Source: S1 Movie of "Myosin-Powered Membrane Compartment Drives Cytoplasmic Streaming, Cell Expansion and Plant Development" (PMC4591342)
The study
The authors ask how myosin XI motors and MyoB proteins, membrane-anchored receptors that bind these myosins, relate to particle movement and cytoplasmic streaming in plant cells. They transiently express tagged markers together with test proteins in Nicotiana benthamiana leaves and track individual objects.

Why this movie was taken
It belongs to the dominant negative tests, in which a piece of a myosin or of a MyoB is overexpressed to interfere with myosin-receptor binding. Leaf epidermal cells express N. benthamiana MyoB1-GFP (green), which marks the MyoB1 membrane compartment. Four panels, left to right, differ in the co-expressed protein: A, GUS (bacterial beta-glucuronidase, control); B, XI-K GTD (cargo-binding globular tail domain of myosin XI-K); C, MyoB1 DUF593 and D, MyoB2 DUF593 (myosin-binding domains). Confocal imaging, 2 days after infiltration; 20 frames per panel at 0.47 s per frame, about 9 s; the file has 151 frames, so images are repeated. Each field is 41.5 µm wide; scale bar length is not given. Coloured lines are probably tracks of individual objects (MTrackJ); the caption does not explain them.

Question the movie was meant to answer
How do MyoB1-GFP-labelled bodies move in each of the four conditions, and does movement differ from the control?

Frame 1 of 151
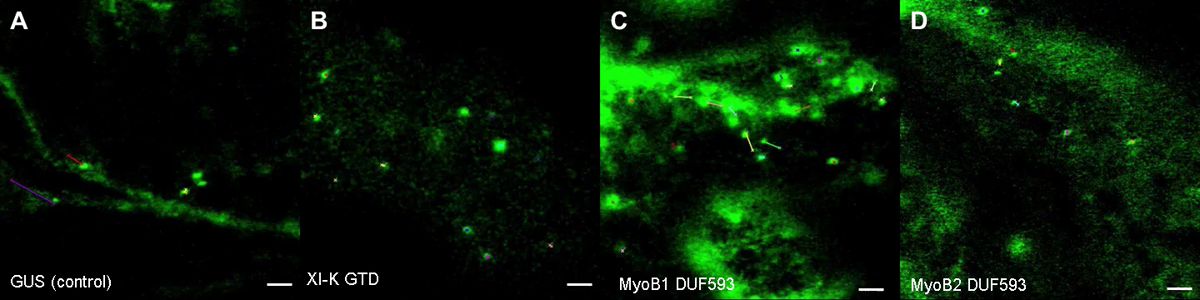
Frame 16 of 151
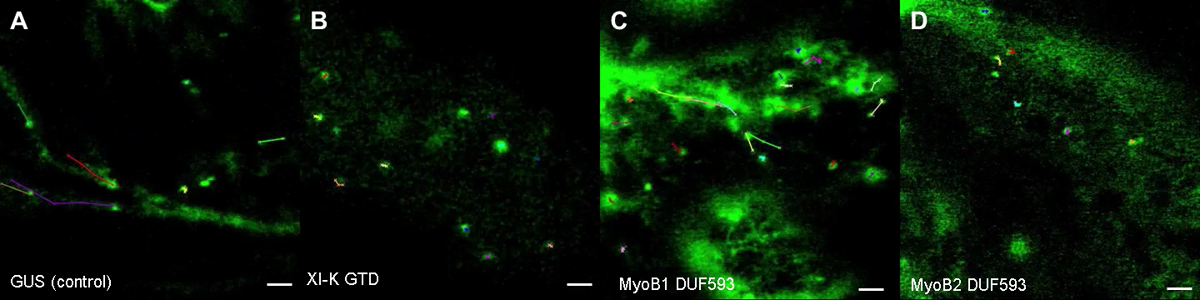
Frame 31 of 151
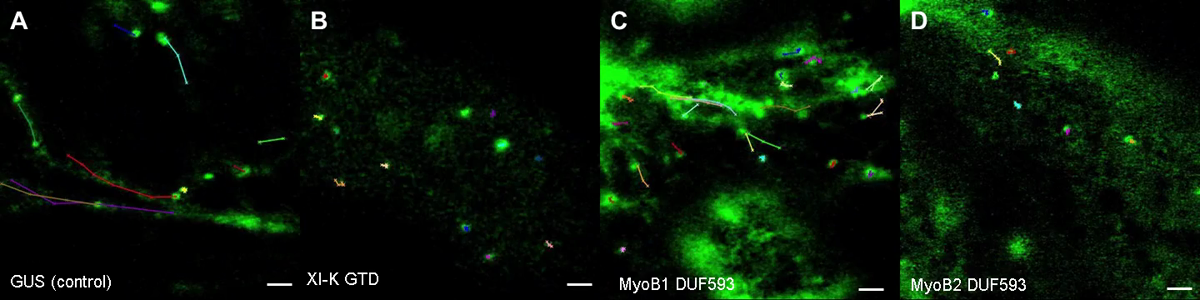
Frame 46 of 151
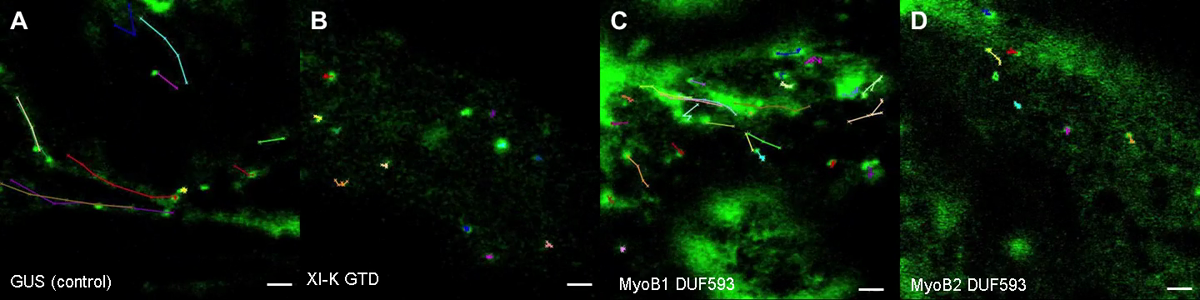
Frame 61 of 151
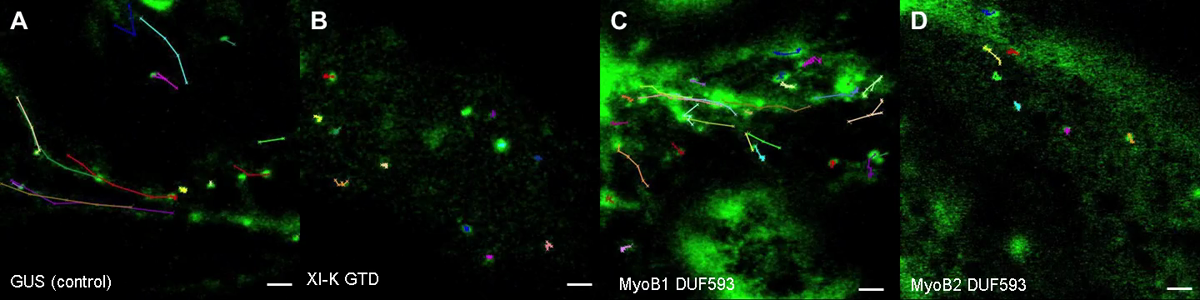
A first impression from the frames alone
Three successive MyoB1 bodies appear to use one route, and the parked body on it is a waypoint rather than a source. Seen: around frames 1-9 a body runs along the inner end of this path to the node. Around frames 86-107 another leaves the parked body and runs along the outer part. Around frames 108-112 a labelled spot lies beyond the parked body, is beside it at 116-121, and then runs along the same line at 125-138, reaching the first traveller's segment. All go the same way. Inference: a long, stable, unipolar actin route persists for the whole movie, and this dominant negative does not block its use. The third body probably arrives from outside, pauses beside the parked one and continues. This changes the earlier reading of repeated departures from one spot.

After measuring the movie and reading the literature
Two fast bodies share one path; no pause
In one plant cell making a fragment meant to weaken myosin transport, two glowing membrane bodies ran about two seconds apart in the same direction along nearly the same path, as bodies do in the control cell, and the supposed stop of the later one is only a repeated image.

What cannot be tested comes first. No actin marker was imaged, the fragment carries no fluorescent tag, and there is one focal plane. So an actin route, its polarity and the effect of the fragment remain inference.

MyoB1-GFP marks small membrane bodies that myosins pull through the plant cell. In the cell that also makes the MyoB1 myosin-binding fragment, the first reader saw three bodies use one route past a parked body, the third stopping there.

Two of the three can be followed. The panel holds 19 distinct images, each repeated over seven or eight file frames. A body appears outside the parked one in image 15, is beside it in image 16, and runs inward until image 19. Its four steps are nearly equal, 6.4 to 8.1 µm/s. The 'pause' at file frames 116-121 is one repeated image. About 2.3 s earlier another body ran inward at 4 to 6 µm/s, its path 0.2 to 0.55 µm away over about 6 µm.

The rest is weaker. The first traveller is a separate spot in one image, and the third body passes it 0.9 µm to the side, so persistence for the whole movie is not shown. The second emerged when the parked spot split, and drawn tracks prevent a count there. The parked body itself finally creeps inward. No body ran outward on the path, but neither did any on 30 shifted copies of it, while three of these held a chance inward chain. One-way traffic here is therefore not evidence of a special polar track.

The best explanation is ordinary: bodies share a lane, an actin bundle or a stream beside it. The control cell does the same, with a pair 0.16 to 0.64 µm apart at 6 to 8 µm/s. Inert µNS bodies under the same fragment also follow one strand one way, four of four, so a shared lane does not require attached myosin.

The source paper does not describe this route, but its model shows MyoB bodies moving one way on a polar actin bundle, and it reports that this fragment only lowers mean speed to 59% of control. Related MyoB puncta run straight along actin at 1-9 µm/s. What is new is one instance, two bodies in one cell.

One detail may be worth a check: the fastest body, visible in five images, has no author track, although Methods say all objects seen for three frames were tracked.

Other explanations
(1) Passive carriage in one cytoplasmic stream or thin strand rather than each body walking on a bundle: cannot be separated. For: inert µNS bodies, in the same DUF593 condition, also follow one strand one way, 4 of 4, so a shared one-way path does not need attached myosin. Against: the parked body stays put within about 1 µm while body 3 passes at 7 µm/s; MyoB1 bodies are faster than µNS on average. 0.3.
(2) Different filaments or depths that project close together: not excluded below about 0.5 µm. Outer segment 0.2; inner segment about 0.5, because body 3 is 0.9 µm from body 1.
(3) The spot at (255,164) in image 15 is unrelated and body 3 was released by the parked body: its absence there in image 16, the even steps and survival of the parked spot argue against. 0.1.
(4) Body 2 came from a two-body cluster already parked (a source) rather than arriving in images 9-10: about even. The spot was large in images 1-2 (green area about 66 px against 39 px in image 4, partly overlay); a faint patch at (258,164) in image 9 could be an arrival.
(5) Weak or absent DUF593 expression in this cell: no fluorescent tag; 0.3 as a contributor to the high speeds.
(6) Drift or repeated frames as cause of the runs: excluded; repeated frames do cause the 'pause'.
(7) Chance alignment of two unrelated runs: one inward chain in 3 of 30 shifted lanes, so one run per lane is not rare; two within 0.55 µm is less likely, about 0.1.

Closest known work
Nearest: PMC4591342 (source, opened): same movie; reports partial inhibition and models one-way traffic on actin bundles; does not follow successive bodies on a route. Left as new: only this instance, two bodies in one DUF593 cell.
PMC8514473 (opened, passages): MyoB-family MRF7 puncta in tobacco leaf epidermis move on straight trajectories along actin, 1-9 µm/s, mean 4; same kind of movement and speed; no DUF593 dominant negative with successive bodies in the passages read.
PMC3432474 (opened, passages): myosin XI-K vesicles trafficking along F-actin bundles; no successive-use analysis in the passages read.
PMC3953408 (opened, passages): mitochondria on circular F-actin bundles in root hairs; cites uniform polarity of F-actin within a bundle; different cell and cargo.
PMC13680970 (opened, passages): MyoB1 DUF593 fused to organelles as a myosin-recruiting 'Booster' in N. benthamiana; different question.
PMC2504477 (opened, passages): abstract reports a myosin head decorating actin that coincides with fast streaming; nothing on shared one-way routes found.

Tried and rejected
Drift as the cause of the shared line (0.7 px or less). Two shifted kymograph lines (+15, -20 px) lacked these streaks but caught other bright objects; the wider test of 30 shifted lanes found an inward chain in 3, so those two lines alone were too kind to the claim. Reverse traffic: none on the lane, but none on any shifted lane either, so it is uninformative about polarity. Splitting versus arrival of body 2 by summed green: spoiled by red overlay growing from 16 to about 60 px. Unmasked blob centroids near the inner node are contaminated by tracks, so overlay pixels were masked. Kymographs of panel A's strands were unclear; its pairs were measured from images and track vertices. In panel A the agreement is not perfect: non-overlapping ends of the paired tracks are 1.2-2.3 µm apart.

